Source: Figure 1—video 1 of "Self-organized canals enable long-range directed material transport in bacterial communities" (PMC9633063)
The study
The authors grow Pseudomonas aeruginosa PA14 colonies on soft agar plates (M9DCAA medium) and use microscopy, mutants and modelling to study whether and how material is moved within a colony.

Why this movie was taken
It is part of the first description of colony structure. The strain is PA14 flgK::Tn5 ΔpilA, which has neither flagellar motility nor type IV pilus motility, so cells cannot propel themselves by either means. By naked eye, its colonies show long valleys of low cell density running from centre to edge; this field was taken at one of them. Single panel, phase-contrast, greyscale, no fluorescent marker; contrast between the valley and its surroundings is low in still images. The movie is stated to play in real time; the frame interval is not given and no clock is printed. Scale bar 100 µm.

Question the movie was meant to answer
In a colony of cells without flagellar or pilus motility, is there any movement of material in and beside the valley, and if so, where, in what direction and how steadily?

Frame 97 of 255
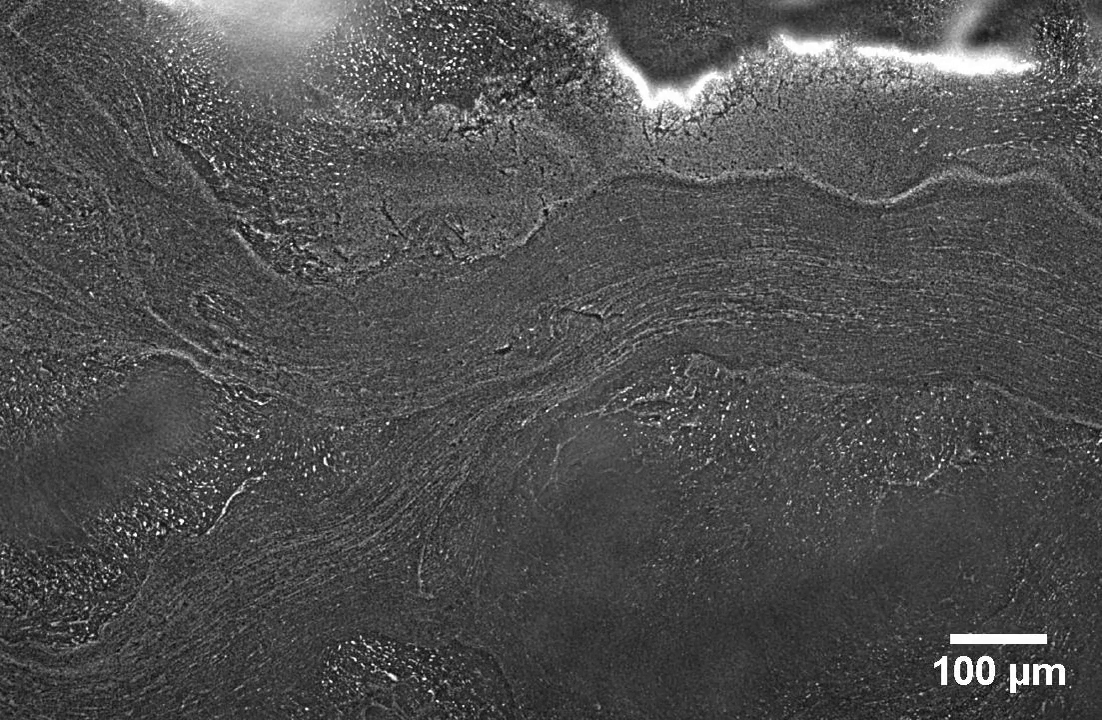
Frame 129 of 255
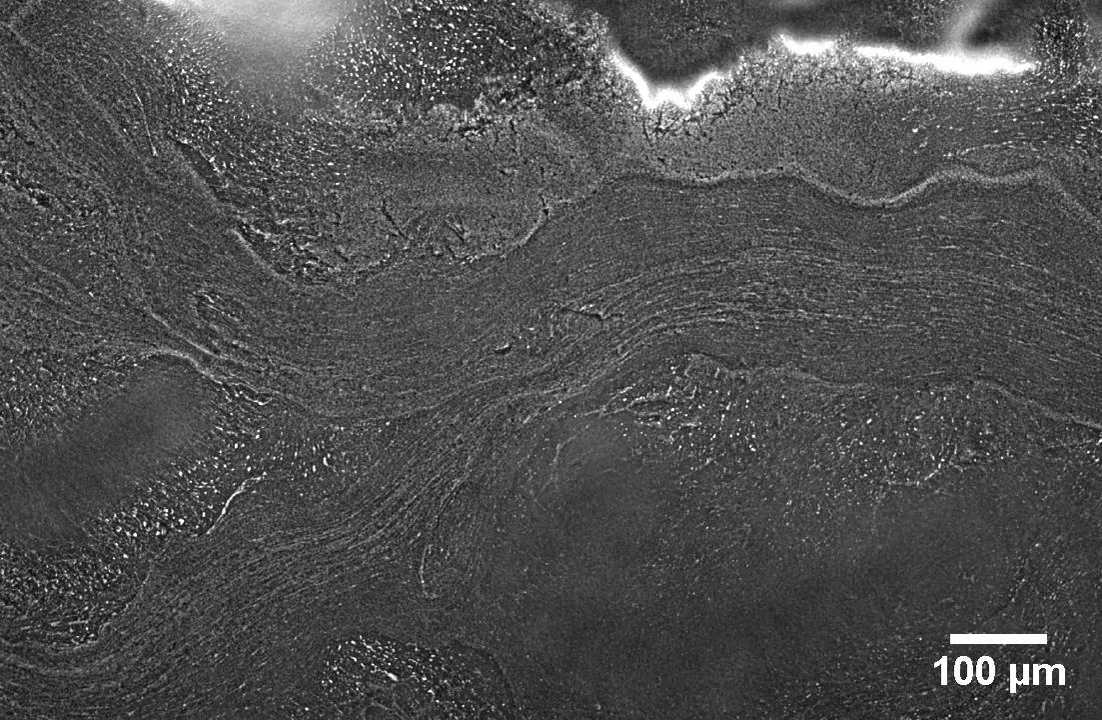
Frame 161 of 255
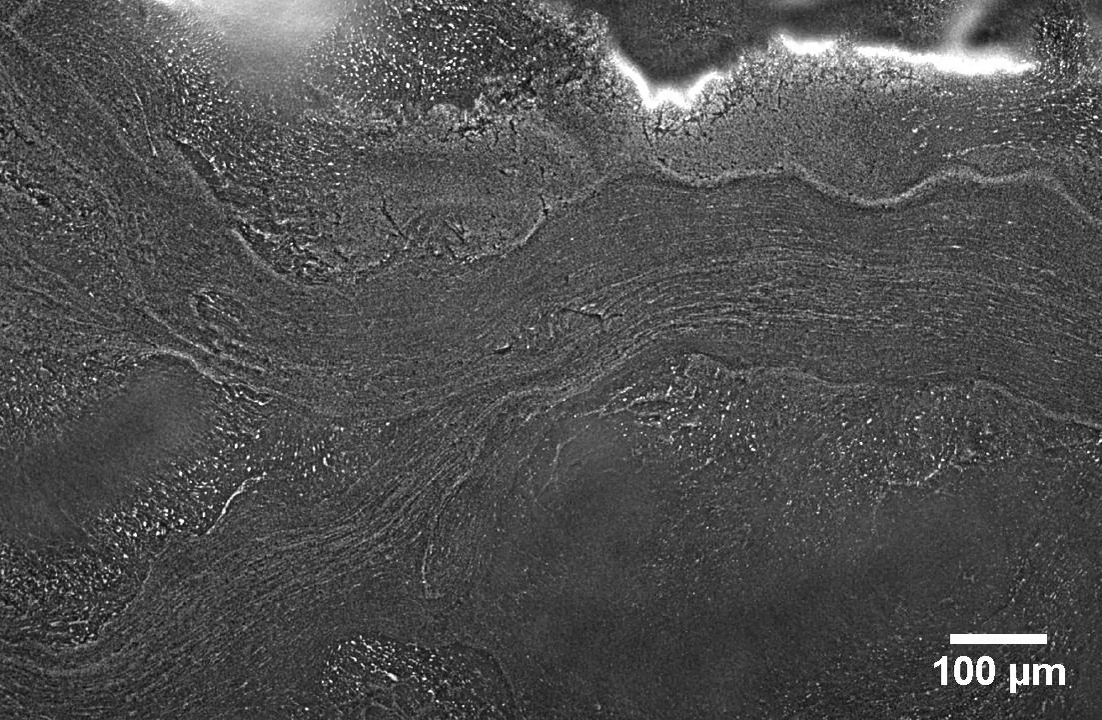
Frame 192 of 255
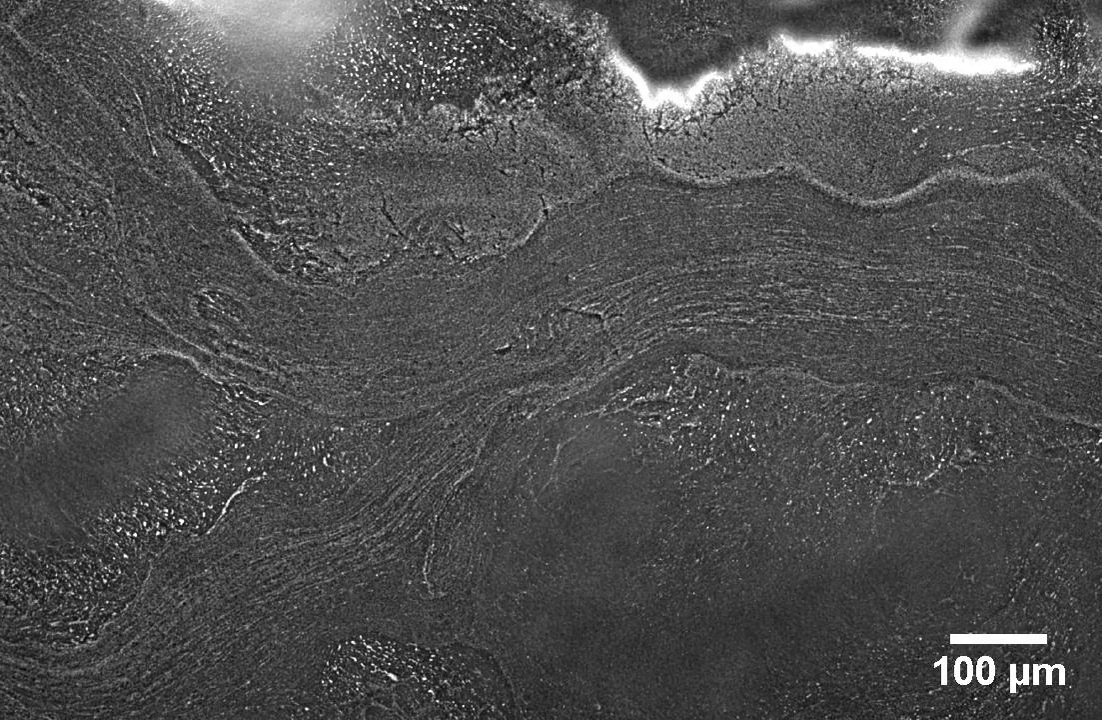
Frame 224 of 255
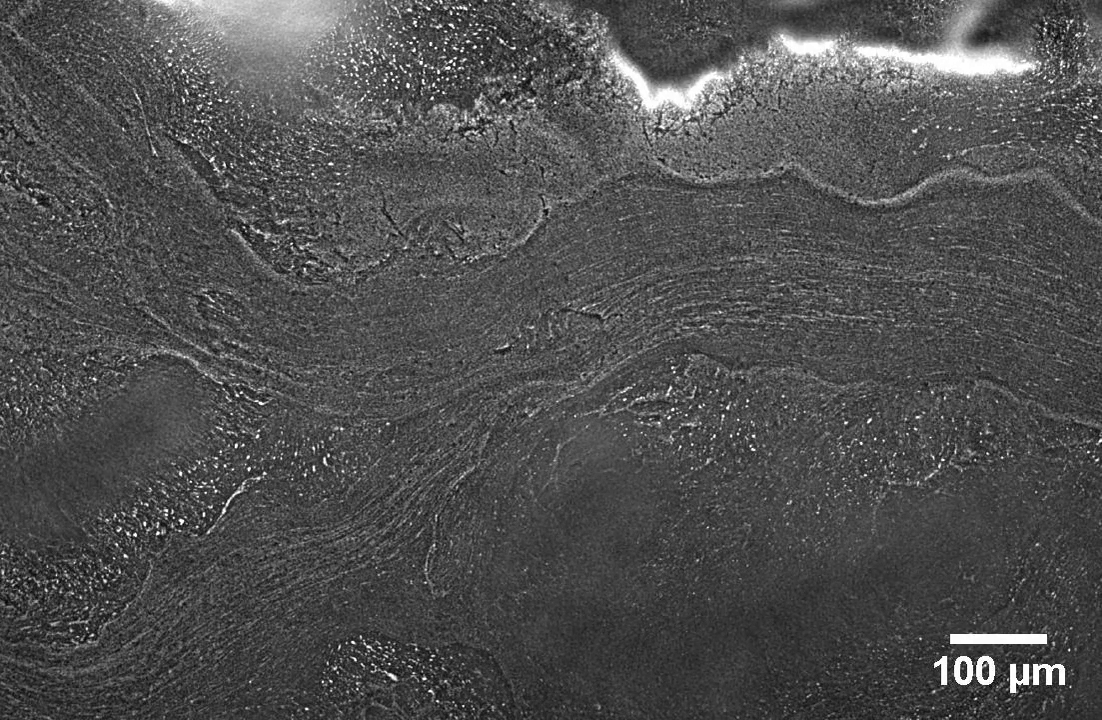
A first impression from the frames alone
The seam between the two inflows migrates and becomes S-shaped while mean speed stays steady. Seen: early in the movie the lower arm's dense streaks enter the main channel as a nearly straight diagonal bundle. From about frame 130 a brighter seam appears there. By the last frames it runs more nearly parallel to the upper arm's stream, then bends along the inner side of the main channel, and the streaks on its lower-arm side meet it more steeply. The displacement is of order tens of micrometres. Known: in viscous, poorly mixing flow, the line dividing two merging streams reports their relative fluxes, and a viscosity difference can deform it. Inference: the share or properties of material from the two arms may be changing although the overall stream is steady. The seam could instead be a passing concentration front or a newly gathered sheet of cells or matrix. The notes describe the shift only as loose edge material.

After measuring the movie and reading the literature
Slow bank layer narrows one bacterial stream junction
At one junction of two streams in a colony of bacteria that cannot swim or crawl, a slowly creeping layer on one bank moves about 15 micrometres into the fast stream and bends it, while the measured flow from each arm shows no trend.

These bacteria cannot swim or crawl, so what moves is carried. Two arms join into one channel; the first reader saw a bright seam at the junction shift and bend, and read it as the dividing line between the inflows and a possible change in their shares.

Missing first: there is no depth, density, tracer or frame-rate information, and this is one event at one junction. Its cause is untested.

The shift is real. The seam rises about 11-17 pixels and bends. The edge between fast and slow motion advances in 5 of 5 columns along it, by 9-16 pixels, while the outer wall stays still and the bank just downstream moves about 3 pixels the other way. Drift, focus and repeated frames do not explain it.

The seam is not the dividing line. Streamlines from the two arms separate some 20-30 pixels above it in all six windows, without trend. Width-integrated speed in each arm differs by no more than about 4% between start and end. The flux-share reading thus fails its own test, with the reservation that depth is unmeasured.

What the seam borders is a slow layer along the lower arm's right flank, creeping at 0.11-0.16 pixel per frame beside a stream at 0.3-0.6. Two tests ask whether the seam travels with material. Carrying its early position forward in the measured flow gives the late position to within 4.5 pixels, against 12.4 if it had stayed put. Predicting the edge's advance from the layer's own creep works in 4 of 5 columns and fails at the most downstream one; timing is inconclusive, since creep is fastest early, when the edge moves least.

The flow changes too: the lower stream just above the seam turns from 30 to 45 degrees, and one patch in the slot above speeds up from 0.43 to about 0.61 pixel per frame. A slow bank pressing into the inner corner would do this; whether it is the cause is inference. A patch of the upper arm also turns and slows, unexplained.

Neither of two other canals shows such a shift, one measured and one judged by eye; no other opened movie has a junction. The paper shows this field as a still with arrows and reports bands and courses that wander over minutes before settling. This is a small, local instance of that known kind of behaviour, of modest interest.

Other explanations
(a) Changing share of the two arms (first reader). Width-integrated speed late/early: upper 0.96-0.97, lower 0.97 (second transect 1.01-1.03), downstream 1.03-1.04, window scatter 2-6%; dividing streamline without trend within about 5 px. A change of depth could hide a volume change. For it: the upper-arm patch (400-450,360-390) turns 4->23 degrees and slows 0.31->0.21. About 0.08.
(b) A bright sheet or concentration front only carried past. The advection test fits this as well as my reading; against it as the sole account, the velocity field changes too (speed at (540,400) 0.35->0.16; direction +15 degrees). About 0.15.
(c) Focus, drift or codec. Against: checks controls. About 0.02.
(d) Shear-band boundary moving through unchanged material. Not excluded, especially at x=570 where creep does not account for the edge. About 0.05.

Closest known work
Nearest, opened: PMC9633063, the source. Same: fast and slow flow side by side, and courses that wander. Differs: whole courses of developing canals over minutes; here one bank edge at a junction of an open canal within one short recording. What is left as new is only that local instance.
PMC5517621 (opened, passages): confluent streams of unequal viscosity; stream width set by velocity and viscosity ratio; abiotic, pump-driven.
PMC10327653 (opened, passages): P. aeruginosa tendrils and surfactant layers spreading in step; the passages show no internal junctions.
PMC4366508 (abstract only): creep of a granular bed under flow, a physical analogue. PMC6470179 (abstract only): long-range flow in colonies, driven by swimming cells.

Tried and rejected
Lag-1 correlation gave near-zero motion because displacements are about 0.3 px/frame; replaced by lags 4-8. Some points give lag-dependent speeds, so flux trends were checked at lags 4 and 6. Four-window fluxes suggested the upper arm falling 51->43; nine windows at two lags did not support it. A throat transect falling 31->24 was not used: it ends inside the moving bank and near the stuck body. Creep prediction fails at x=570, and x=570 and 620 have failed windows. Speed in um/s is not claimed: at an assumed 10-30 frames/s the visible texture would move only about 3-10 um/s in the main channel, far below the paper's hundreds of um/s for single cells, so it may not track the fastest fluid. The turning and slowing of an upper-arm patch is left unexplained.

